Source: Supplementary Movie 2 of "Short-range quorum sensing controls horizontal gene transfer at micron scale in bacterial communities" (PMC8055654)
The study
The authors grow synthetic communities of Bacillus subtilis in microfluidic chambers and compare how different quorum-sensing systems carry signals between cells, at single-cell resolution.

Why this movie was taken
It shows the PlcR-PapR system (from Bacillus thuringiensis, put into B. subtilis PY79), in which the peptide signal is taken up into cells before it is sensed. Two genotypes share one chamber. Producers make and sense the signal and carry constitutive BFP (shown in cyan); receivers can only sense it and carry constitutive RFP (red). Both express YFP (yellow) in response to the signal. Panels, top to bottom, show the same chamber: BFP and RFP; BFP and YFP; YFP alone. The chamber is about 100 by 60 µm and 0.83 µm high, so cells form a monolayer; one side (apparently the top) opens into a channel with flowing medium. Cells grow at 37 °C. A clock is printed in each panel, from 0 h 0 min to 18 h 50 min. No scale bar is visible.

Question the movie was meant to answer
How is the signal response distributed among producers and receivers, and how does it relate to where the two genotypes lie over time?

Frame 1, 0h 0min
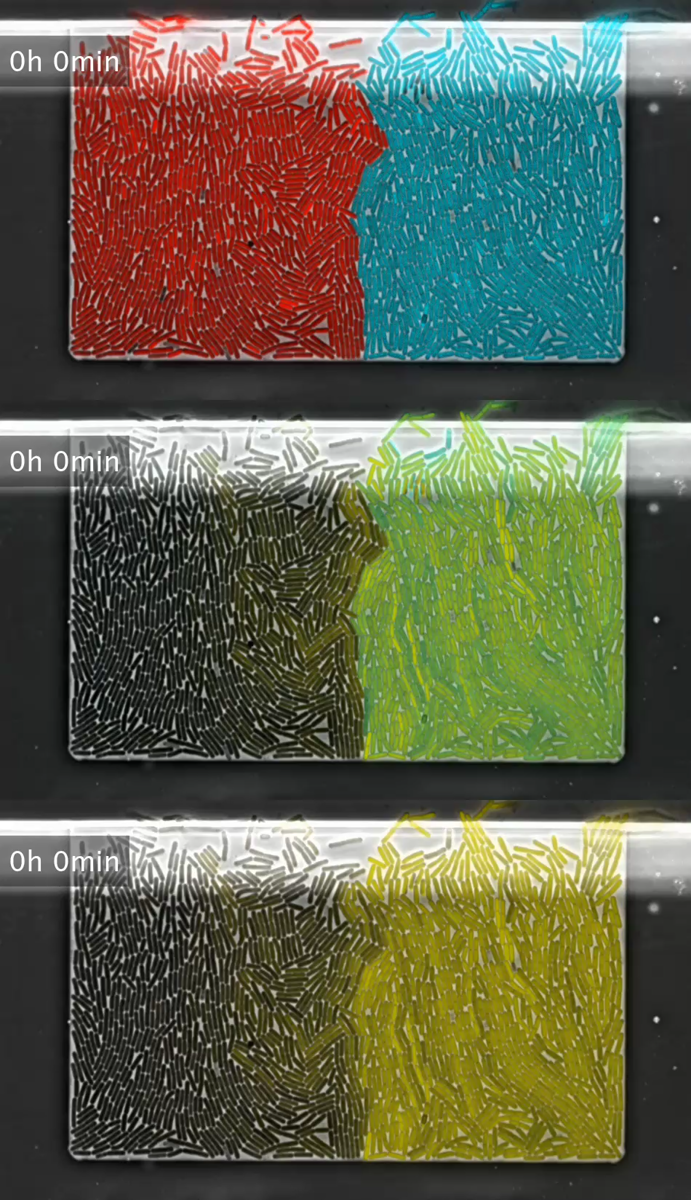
Two Bacillus subtilis genotypes fill the chamber as a growing monolayer, in which dividing cells push their neighbours toward the flowing channel. In its native host, PapR is secreted, trimmed outside the cell, and imported by the oligopeptide permease; inside, it binds PlcR, which then activates target promoters, here reported by YFP. Each importing cell therefore also removes signal from the shared pool, while flow probably washes some away at the open side. The experiment asks how far producers can activate receivers under these conditions.

At clock zero the community is already signalling, with the genotypes in two blocks meeting along one nearly unmixed front. Almost all producers express YFP, including those near the channel, though end-to-end files of cells differ in their YFP to BFP balance, suggesting expression states inherited within lineages. Receivers respond in a gradient: YFP is clearest in the few cell rows touching producers, fades over roughly 25 µm, and is near background farther away. That fits diffusion combined with uptake. YFP drops abruptly at the front, so adjacent cells differ by genotype despite similar surroundings. Producers may preferentially capture their own peptide, but strain differences in reporter or receptor expression could also contribute.

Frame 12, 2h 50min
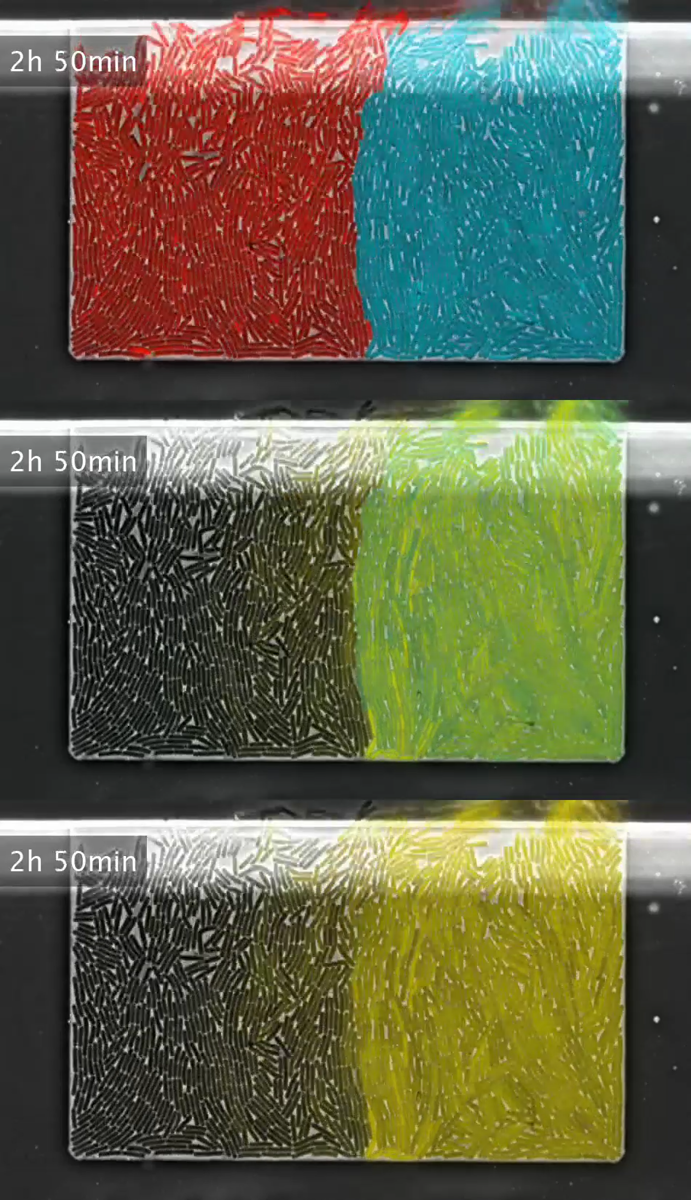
Growth turns the community over without erasing the signalling pattern. The receiver bulge that jutted into the producers near the opening is swept out, leaving a smoother front with little net gain for either genotype. An oblique file of YFP-brighter receivers is likewise carried outward until it no longer stands out, showing that cells move through while the pattern stays. The printed clock jumps backward here because it rounds hours up; at ten minutes per frame, 1 h 50 min has passed, enough for perhaps one or two divisions.

Growth would dilute YFP, so continuing PapR supply probably sustains the receiver gradient. It reaches no farther and may be slightly dimmer, as expected if uptake and loss balance production. Producers stay strongly on and look more even, although bright and dim files persist near the front. A few BFP-rich, YFP-poor producers lingered at the mouth beside bright neighbours before disappearing, so cell state, not only washout, probably explains their weak response.

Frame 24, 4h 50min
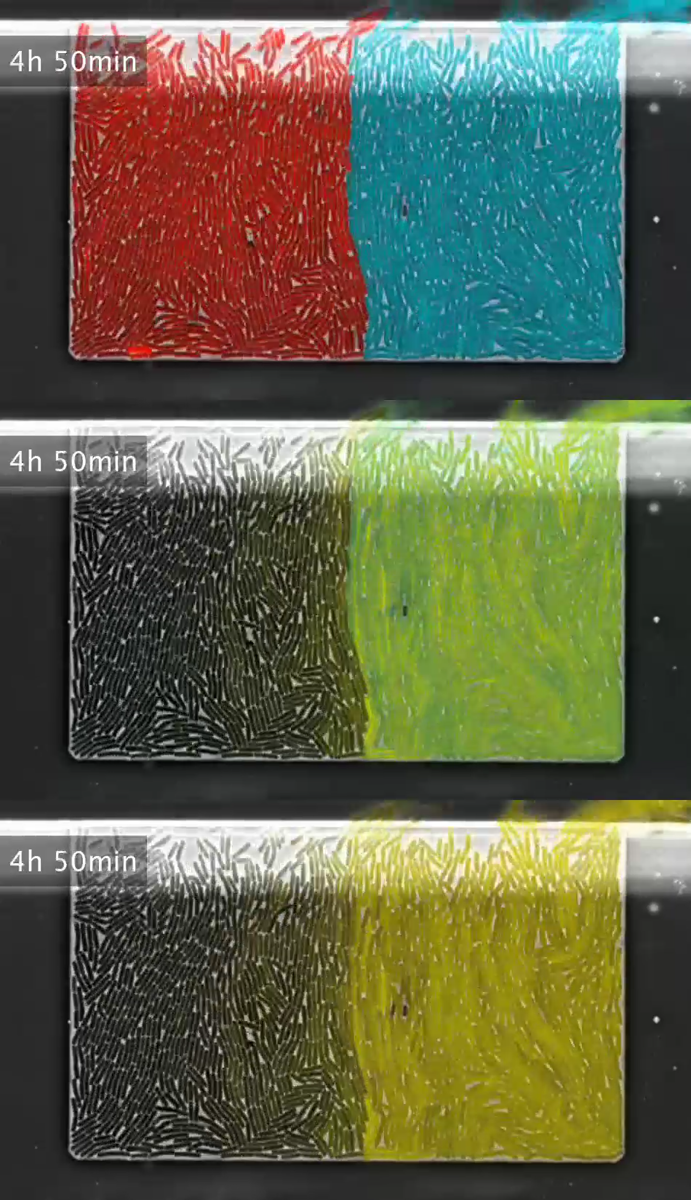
PapR signalling stays local while growth renews the monolayer. Patches of cells lost at the mouth on both sides of the front are refilled from within. The front shifts only a micrometre or two toward the receivers, within the range of its earlier wobble, so neither genotype clearly gains ground. The receiver gradient still fades over about the same distance: two more hours of production (judging by the clock's rounding pattern) have not let PapR accumulate deeper, which supports a steady balance of supply, uptake and loss.

Producers at the front now differ sharply: a thin BFP-rich, YFP-poor file lines its upper half, while YFP-bright files persist at the closed end. PapR loss to neighbouring receivers could dim edge producers, but the bright ones also touch receivers, so inherited cell state probably contributes. One cell among the producers lacks both BFP and YFP, drifting slowly toward the channel. It is probably dead or leaky rather than merely unresponsive, unlike a neighbour that keeps BFP but has little YFP.

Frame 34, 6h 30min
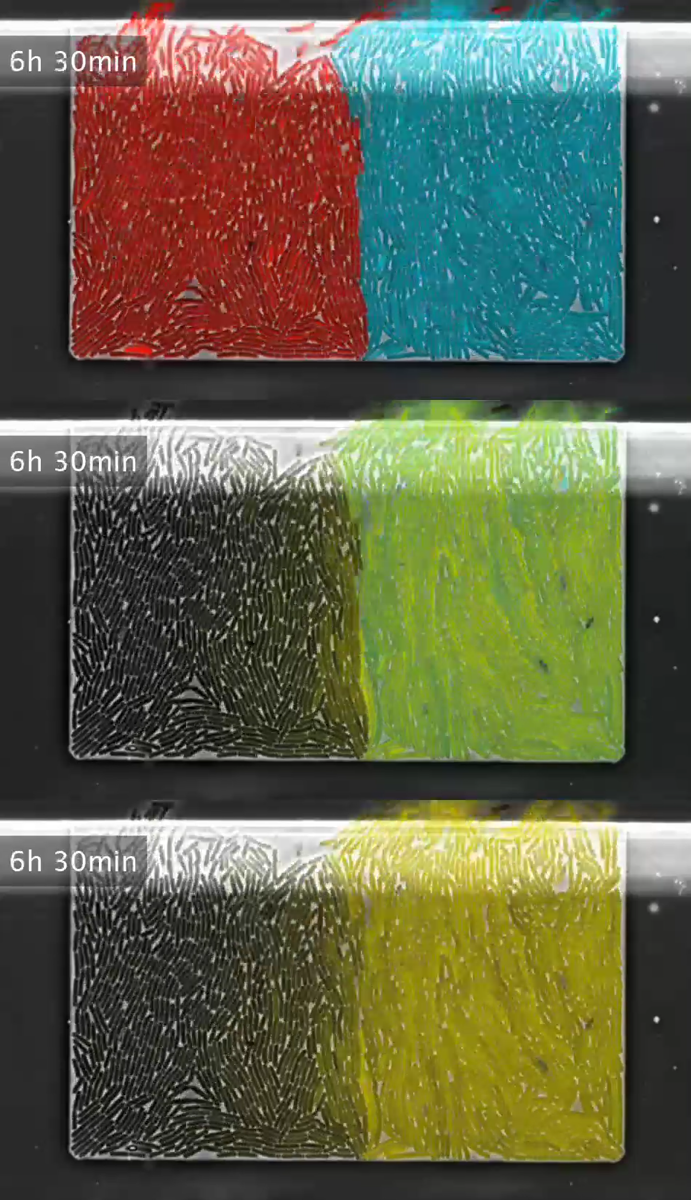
The producers keep the chamber signalling while individual cells drop out of the response and are flushed away. The cell lacking both BFP and YFP rode outward with a small patch of BFP-positive, YFP-poor neighbours and left with them. These neighbours sat among bright cells sharing similar PapR, so their low YFP is probably a cell state, perhaps shared by descent. Meanwhile, a few new dark cells appeared on the far side of the producer block, most likely separate cases of damage or death, though lost expression is possible.

Producers lost at the mouth were replaced by growth from inside within about an hour. Receivers edged a couple of micrometres into the upper front, while producers splayed across them at the opening, so neither clearly won territory.

The receiver YFP gradient kept its reach but steepened: receivers within about 8 µm of the front brightened by roughly 10–15% while their RFP held steady. Supply and loss therefore still balance at a distance, while cells at the front probably retain a little more signal or YFP. At the closed end, the YFP-bright producer file still borders receivers, so contact with signal-consuming receivers alone does not dim a producer.

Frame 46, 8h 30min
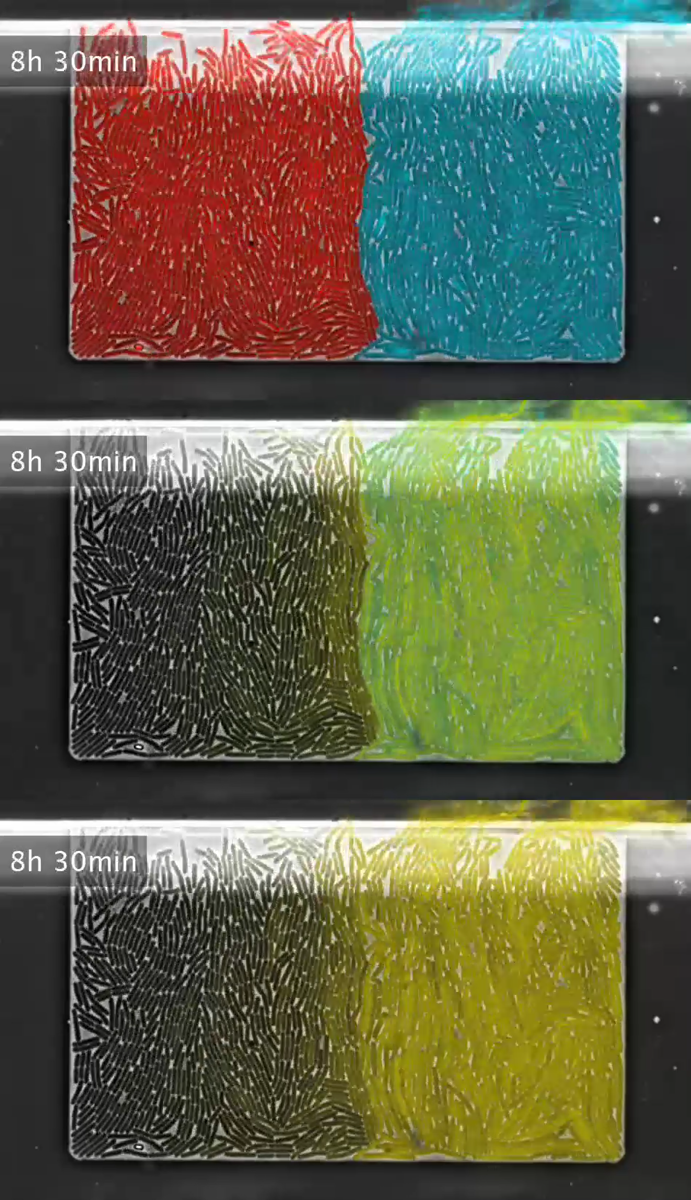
Signalling keeps its reach while growth reshapes the front differently at its two ends. At the opening, the producers that had splayed over the receivers were carried off within minutes, and the front there now stands nearly straight. Near the closed end, receivers bulge slowly, by a couple of micrometres, into producer territory, while a few producers lying along the back wall extend beneath them. These deep cells probably matter more: flow removes cells at the mouth, whereas descendants of cells at the back can refill the files ahead of them.

The receiver YFP gradient follows this bulge without clearly reaching farther, as expected if PapR responds to the current front and is taken up locally. Among producers, the bright file at the closed end has lost its prominence, and BFP-rich, YFP-poor streaks now run near the lower front. Lineage replacement, a switch in cell state or local PapR loss could each explain this. The dark cells on the far side were carried out, with YFP-positive producers filling their place.

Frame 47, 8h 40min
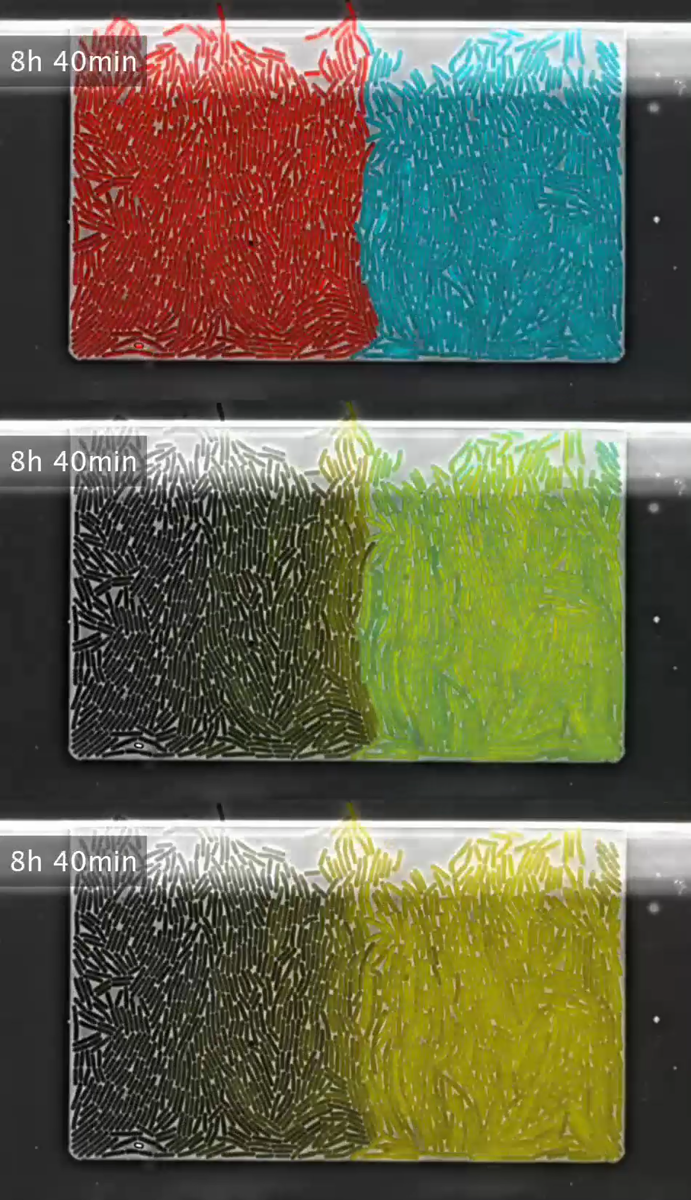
Producer growth is steady but its removal is episodic. A crowd of producers that had spilled from the mouth into the channel has gone within ten minutes, taking a patch of cells just inside the opening beside the front. Flow probably sheared off the tangled overhang as a clump. Receivers bordering the gap fan out, a few trailing into the channel; these edge cells are visibly YFP-positive, so they carry their response out with them as they leave.

Deeper in, the front and the receivers' bulge near the closed end hold their positions, which suggests that loss at the mouth barely disturbs the interior on this timescale. The receiver YFP gradient is also unchanged, but that is weak evidence about PapR: ten minutes is probably less than one division, so existing YFP would hardly be diluted even if supply dipped. BFP-rich, YFP-poor producers still streak the lower front and occupy the far corner of the mouth, so their differences outlast this washout.

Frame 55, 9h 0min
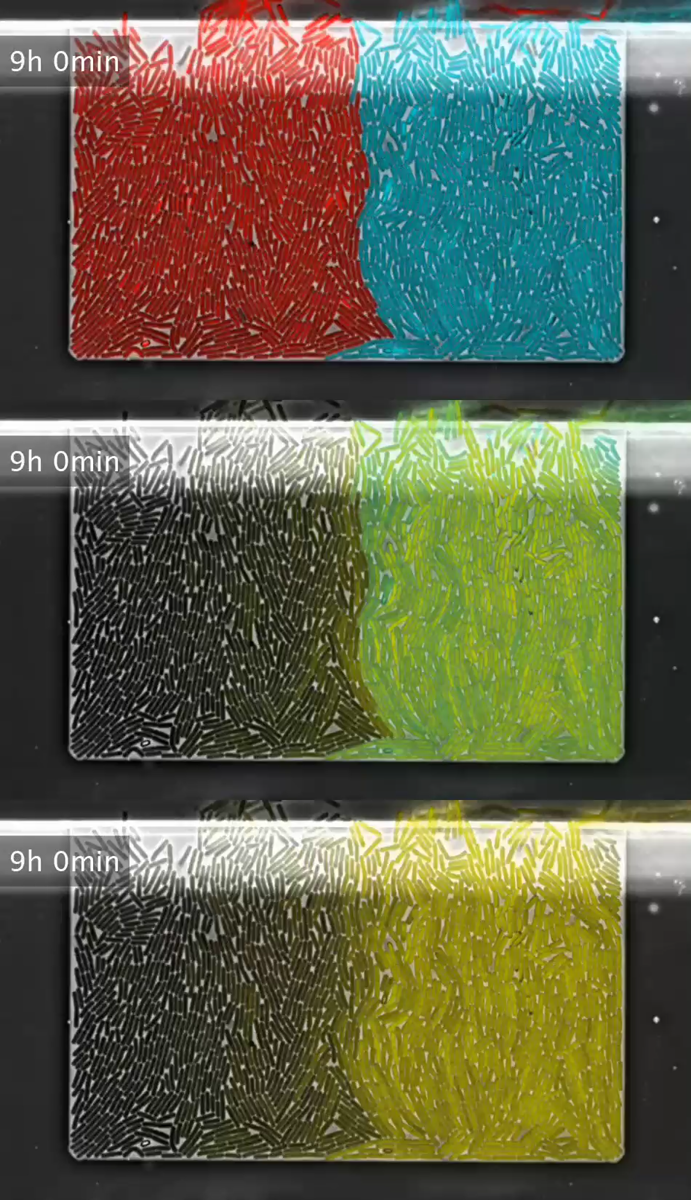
Growth at the closed end is wedging the genotypes past each other while signalling keeps its limited reach. Receivers pack obliquely into a point that advances roughly 2–3 µm into the producers, while producers along the back wall extend about 5 µm beneath them. The clock's rounding makes this about 80 minutes. The wedges probably reflect growth pressure steered by cell alignment, and neither genotype clearly wins ground.

Receivers at the point now have producers on two sides, yet their YFP stays well below the producers', so having more producer neighbours does not close the gap. Their YFP still fades with distance and looks no stronger, consistent with local uptake limiting PapR. BFP-rich, YFP-poor producers persist along the front, and a BFP-bright group there drifts slowly outward.

Growth refills the mouth. Receiver files in the channel trail past the producers' side, so flow probably carries escaped PapR away from receivers rather than delivering it to them.

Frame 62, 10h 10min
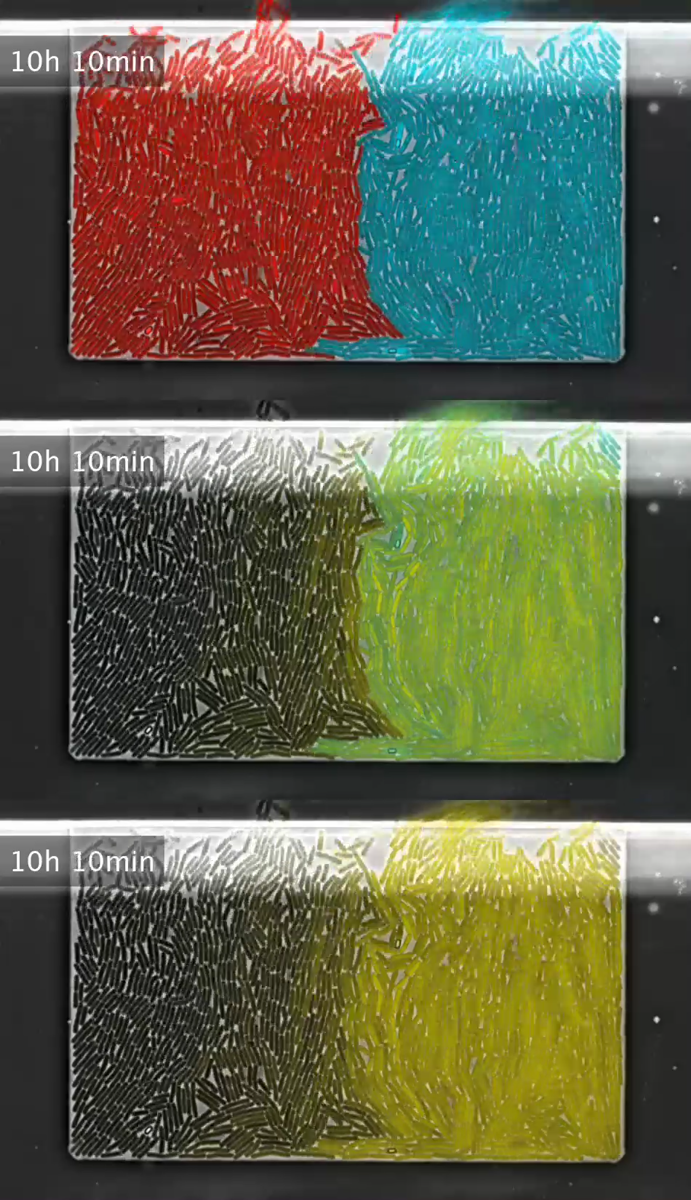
One producer at the front has left the growth cycle and is probably sporulating, and both genotypes now deform around it. This BFP-rich, YFP-poor cell carries, at its end toward the back wall, an oval body about 1.5 µm long that turns bright in phase inside a dark rim, as a maturing endospore does. It advanced only about 10 µm toward the mouth in roughly 70 minutes, slowing as it went, while neighbours streamed past and left. Its low YFP may therefore reflect a change of cell programme rather than lack of PapR. Similar ovals lie in the producer wedge and among receivers near the back wall. Producers curl crosswise below the slow cell, and receivers form a small hook into the producers just above it.

Many of the other BFP-rich, YFP-poor producers along the upper front have been carried out, so the block looks more even, although streaks remain near the front and at the far corner of the mouth. Near the closed end, the producers along the wall extend 4–5 µm farther, while the receiver point gains less than 2 µm.

Receiver YFP still fades over a similar distance despite this local remodelling, so the hook has not let PapR activate receivers deeper in their block.

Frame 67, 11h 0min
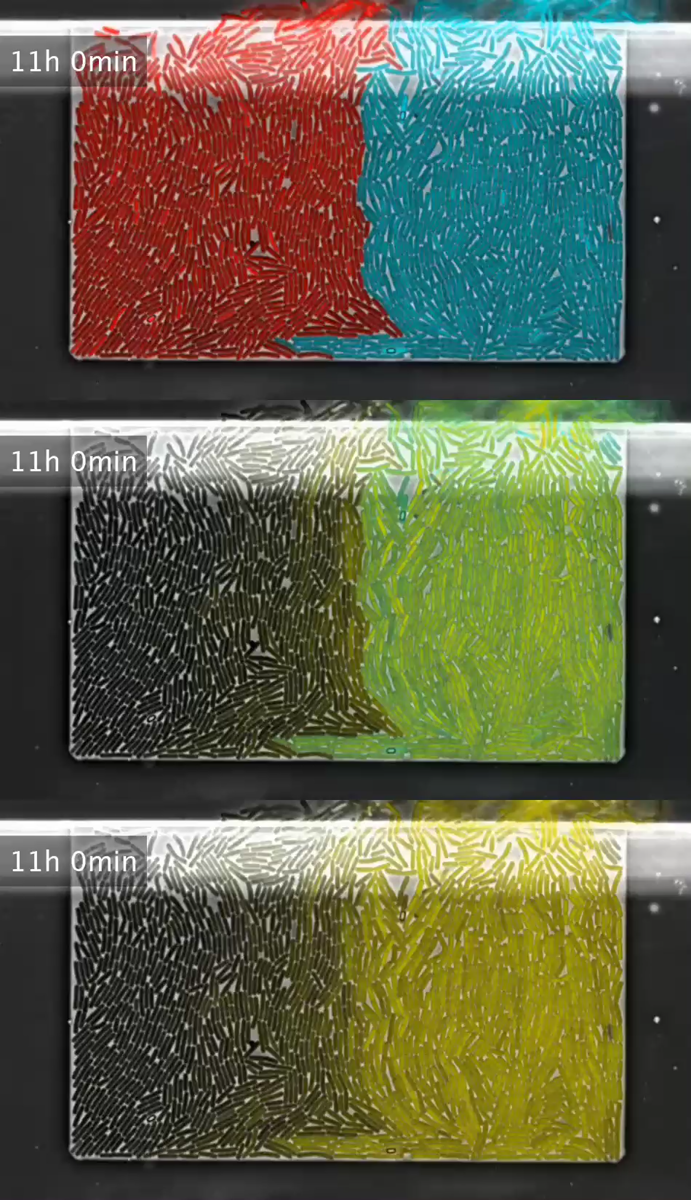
Producers keep extending beneath the receivers along the back wall, the main lasting change at the front in these 50 minutes. Their tip gains roughly 6 µm while the receiver point above barely moves, as expected if cells aligned with the wall push lengthwise as they grow; the last few micrometres have begun to lift off the wall, with receivers slipping beneath. The cells in this thin wedge remain YFP-positive to the tip despite receivers around them. Inherited YFP may contribute, but this also fits producers sensing much of their own PapR. Receivers over the wedge gain no strong YFP band, and the main gradient keeps its reach, so such a narrow source activates neighbours only weakly.

Near the mouth, the receiver hook sharpens, then rides outward and flattens. The BFP-rich, YFP-poor producer with its phase-bright, probable spore sits beside a small gap and creeps outward only about 5 µm, consistent with a cell that no longer grows. A dark, possibly dead cell now lies near the producers' far wall. A dark spot beside a gap among the receivers has kept its place since the start while cells streamed past, so it is probably an attached obstacle.

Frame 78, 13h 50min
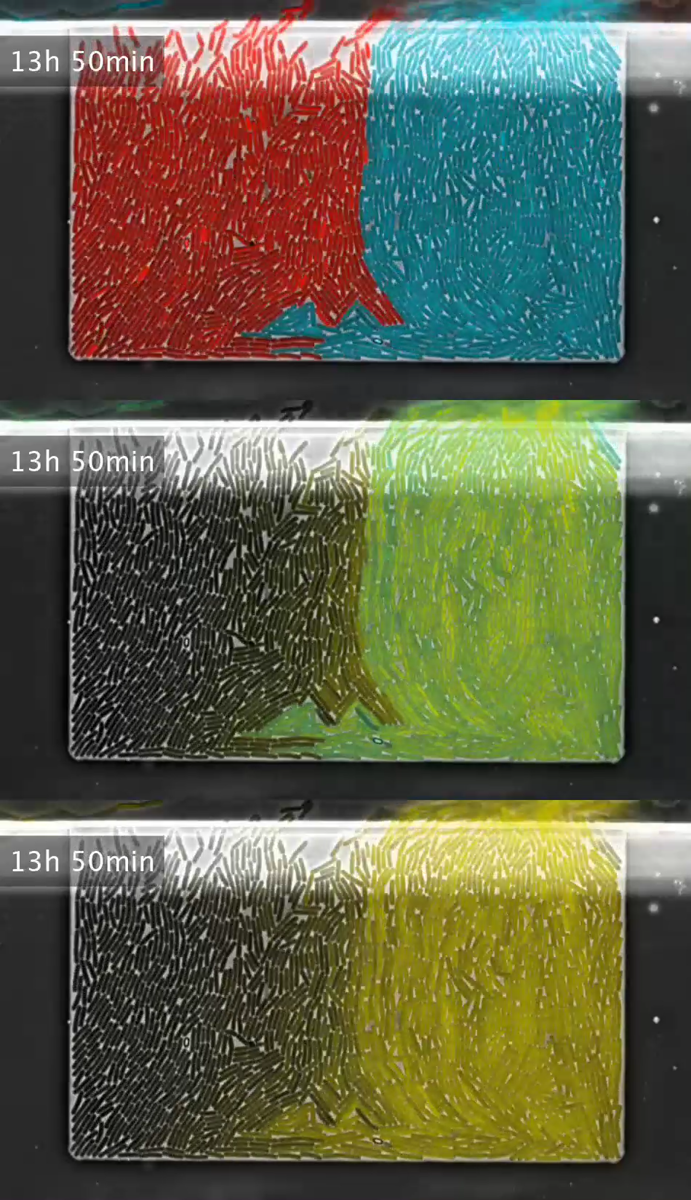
Growth at the closed end lifts the producer wedge farther off the back wall and folds it into the receivers. The clock's rounding makes this about 1 h 50 min. The wedge thickens roughly twofold, its tip gains about 4 µm, and a producer peak splits the receiver point into two prongs, probably because aligned rods buckle under growth pressure. Receivers keep a thin file along the wall beneath the wedge, so producers do not own the back.

An RFP-positive, phase-bright oval among the receivers, probably a spore that does not itself grow, is carried outward at increasing speed, its distance from the wall rising from about 7 to 22 µm. If growth around it drives this motion, the doubling time is near 70 minutes.

The prongs remain clearly dimmer in YFP than the producers flanking them, and receivers above the thicker wedge show no strong response. Geometry alone therefore does not explain the genotype difference.

The slow BFP-rich producer has left with its probable spore, carried out soon after reaching the mouth.

